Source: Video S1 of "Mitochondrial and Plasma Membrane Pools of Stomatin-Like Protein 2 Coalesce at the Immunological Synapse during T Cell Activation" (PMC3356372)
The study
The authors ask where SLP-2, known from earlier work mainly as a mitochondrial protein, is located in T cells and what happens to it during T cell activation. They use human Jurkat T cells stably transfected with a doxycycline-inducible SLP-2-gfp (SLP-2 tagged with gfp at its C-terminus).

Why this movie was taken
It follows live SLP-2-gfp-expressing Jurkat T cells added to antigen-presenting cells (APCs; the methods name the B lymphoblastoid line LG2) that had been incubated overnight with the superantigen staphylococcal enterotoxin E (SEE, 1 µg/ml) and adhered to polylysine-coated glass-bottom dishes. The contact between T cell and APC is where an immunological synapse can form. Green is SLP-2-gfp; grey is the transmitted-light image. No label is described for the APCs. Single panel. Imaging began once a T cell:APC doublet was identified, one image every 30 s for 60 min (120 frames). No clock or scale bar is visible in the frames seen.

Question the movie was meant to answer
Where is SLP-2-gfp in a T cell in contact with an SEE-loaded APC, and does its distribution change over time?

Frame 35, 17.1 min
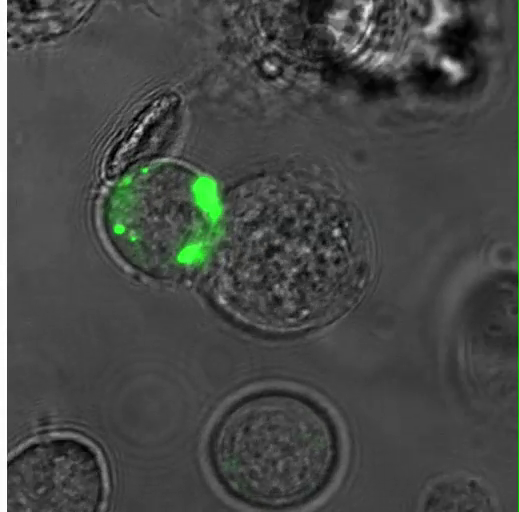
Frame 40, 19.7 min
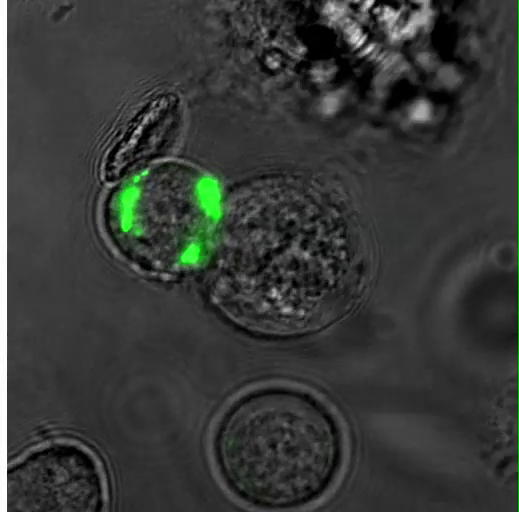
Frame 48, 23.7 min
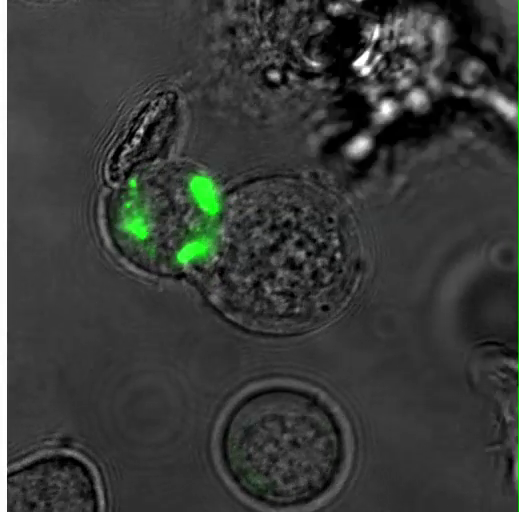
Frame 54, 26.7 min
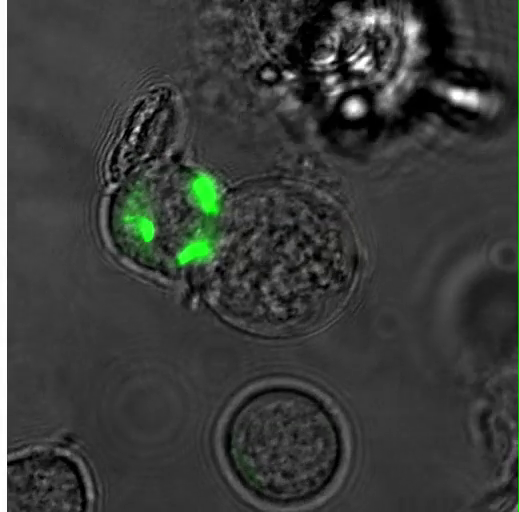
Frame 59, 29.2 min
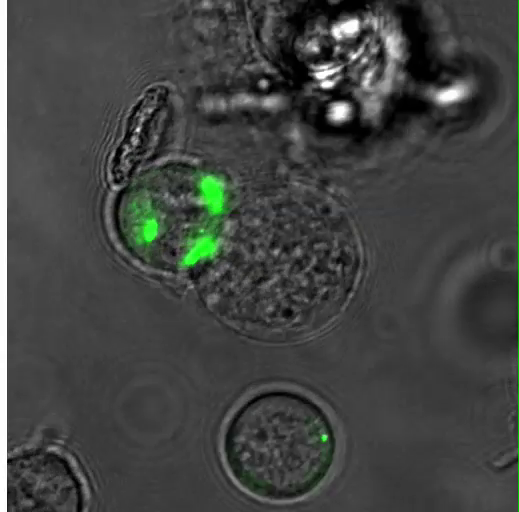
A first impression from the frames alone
The contact pool opens into two marginal lobes for about half an hour, then closes through a beaded chain into one column. Seen: the continuous band thins in its lower middle from about 11 min and leaves two lobes near the contact margins. These last until about 43 min, then separate beads span the gap by about 47 min, and a shorter, almost continuous column fills it by about 55 min. Established: T cells can gather mitochondria at the synapse, and synapses can have peripheral and central zones. Inference: this could be a cross-sectioned ring of mitochondria whose centre later filled, perhaps when a centrosome, nucleus or vesicle cluster left the middle. It could also be two unrelated clusters merging. The reversal on a scale of tens of minutes is not covered by a simple 'recruited and held' picture.

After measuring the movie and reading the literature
Synapse mitochondria split in two, then look rejoined
In the one T cell filmed touching its partner cell, the bright band of a mostly mitochondrial protein at the contact splits into two lumps for about half an hour, much as the authors describe, and then looks like one shorter column, a change they do not mention and that a single optical slice cannot separate from one lump sliding out of view.

One doublet was filmed, in one optical slice and without a synapse marker, so what follows is about 1 of 1 cell, and no ring was tested directly.

The first reader's description holds. The T cell begins with a nearly continuous SLP-2-gfp band on the APC side, with a narrow notch already there at 1-7 min. From 11.1 min the notch deepens, and by 18-22 min a gap of 19-24 pixels divides two lobes at the contact margins. The gap is present in 61 of 61 frames from 15 to 45 min at three thresholds, but in only 39 of 61 at the lowest, so dim signal stays between the lobes. Beads bridge it at 46-50 min, and one column remains from about 53 min.

The closing is unequal. The upper lobe shrinks from 644 to 108 pixels without moving inward, the lower mass extends upward, and the column is shorter than the original band (57 against 83-89 pixels). Where the upper lobe was, bright pixels disappear as haze first rises. Whole-cell green, flat until frame 88, then drops by about a fifth while a green neighbour does not. Material leaving the slice would do this. Against that reading, the middle of the contact gains share, 0.19 to 0.43, partly because the lower lobe shifts up, and the transmitted focus measures show no step. True filling therefore stays possible.

Focus alone does not explain everything. The opening starts before the disturbance at frames 26-29, and at frames 37-41 halo contrast and rear cluster area jump while the gap holds.

The paper already describes the first half. This movie's legend says SLP-2-gfp is even at first and then moves to the periphery. On bilayers, a ring was counted in 29 of 37 cells against 0 of 29 without anti-CD3, and segregation from the centre in 25 of 29. Two lobes are the expected side view of such a ring (inference). Yet the paper's own APC doublet at 30 min in Fig. 4C shows a near-continuous beaded band, so two lobes are not the rule with APCs, and two unrelated clusters remain a fair rival.

The second half is not described; the stated late time is 15-30 min. The other two movies have no contact. The nearest other paper opened reports recruitment to virological synapses, and the passages read mention no refilling ring. What is left as new is a late one-column state in one cell, most likely a changed section. Unsaturated z-stacks past 40 min in many doublets, with a central-zone marker, would decide.

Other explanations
(a) True filling of the centre from the lower side. For: beads step into the gap at 46-50 min; middle-third share rises 0.19 -> 0.43; filled state lasts to the end; transmitted focus measures steady during closing. Against: upper lobe fades in place instead of moving inward, whole-cell green falls, lower lobe shifts upward, one saturated slice. About 0.2. (b) Two unrelated clusters that separate and later meet or overlap, never a ring. For: notch between unequal lobes from the start; rear clusters also split and merge; Fig. 4C has no two-lobed doublet. Against: en-face rings in the same line. About 0.3 for the geometry; it overlaps with either view of the closing. (c) The whole sequence is one focal shift. For: disturbance at frames 26-29. Against: opening starts at frame 23; at frames 37-41 halo contrast rises 0.97 -> 1.54 and rear area 172 -> 635 px (a plane change or real rear movement) while the gap stays at 19-23 px. About 0.15. (d) Bleaching or display scaling: whole-cell green is flat to frame 88 and the gap recovers. About 0.02. (e) Centrosome, nucleus or vesicles leaving the centre: no marker; untested.

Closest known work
PMC3356372 (opened; source): same cell line, same even-to-peripheral change, shown en face and counted on bilayers; differs in that its stated late time is 15-30 min and no closing is reported. PMC4301097 (opened, passages only): mitochondria polarize to HIV virological synapses in under 10 min on average, with 60 min z-sweep imaging; same recruitment to a T-cell contact, but the passages read score proximal, medial and distal thirds and mention no central gap or refilling. PMC13296445 and PMC12851894: search openings only, not opened. PMC3094108, recalled as a Drp1 synapse paper, was not in the open collection: untested lead. Eight searches found no refilling ring; they cover only open titles and abstracts. Left as new: only the later one-column state, in 1 of 1 cell.

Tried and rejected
Cross-correlation drift: subregions disagreed, not used. Frame differences: peaks at frames 1-2, 83-85 and 116-117; frame 84 is a brighter transmitted frame, not a splice affecting the pool. Fringe and sliver sharpness: respond near frames 37-43, show no step in the closing, and cannot exclude slow tilt or rolling. Upper/lower mass balance: invalid because of saturation. Threshold sweep: timing and gap hold at 120-160 but weaken at 80-100. Middle-third share favours the rival of real filling and is reported, but the lower lobe's upward shift confounds it. Videos S2 and S3 as repeats: no contact; they only show that bright clusters change outline within minutes.

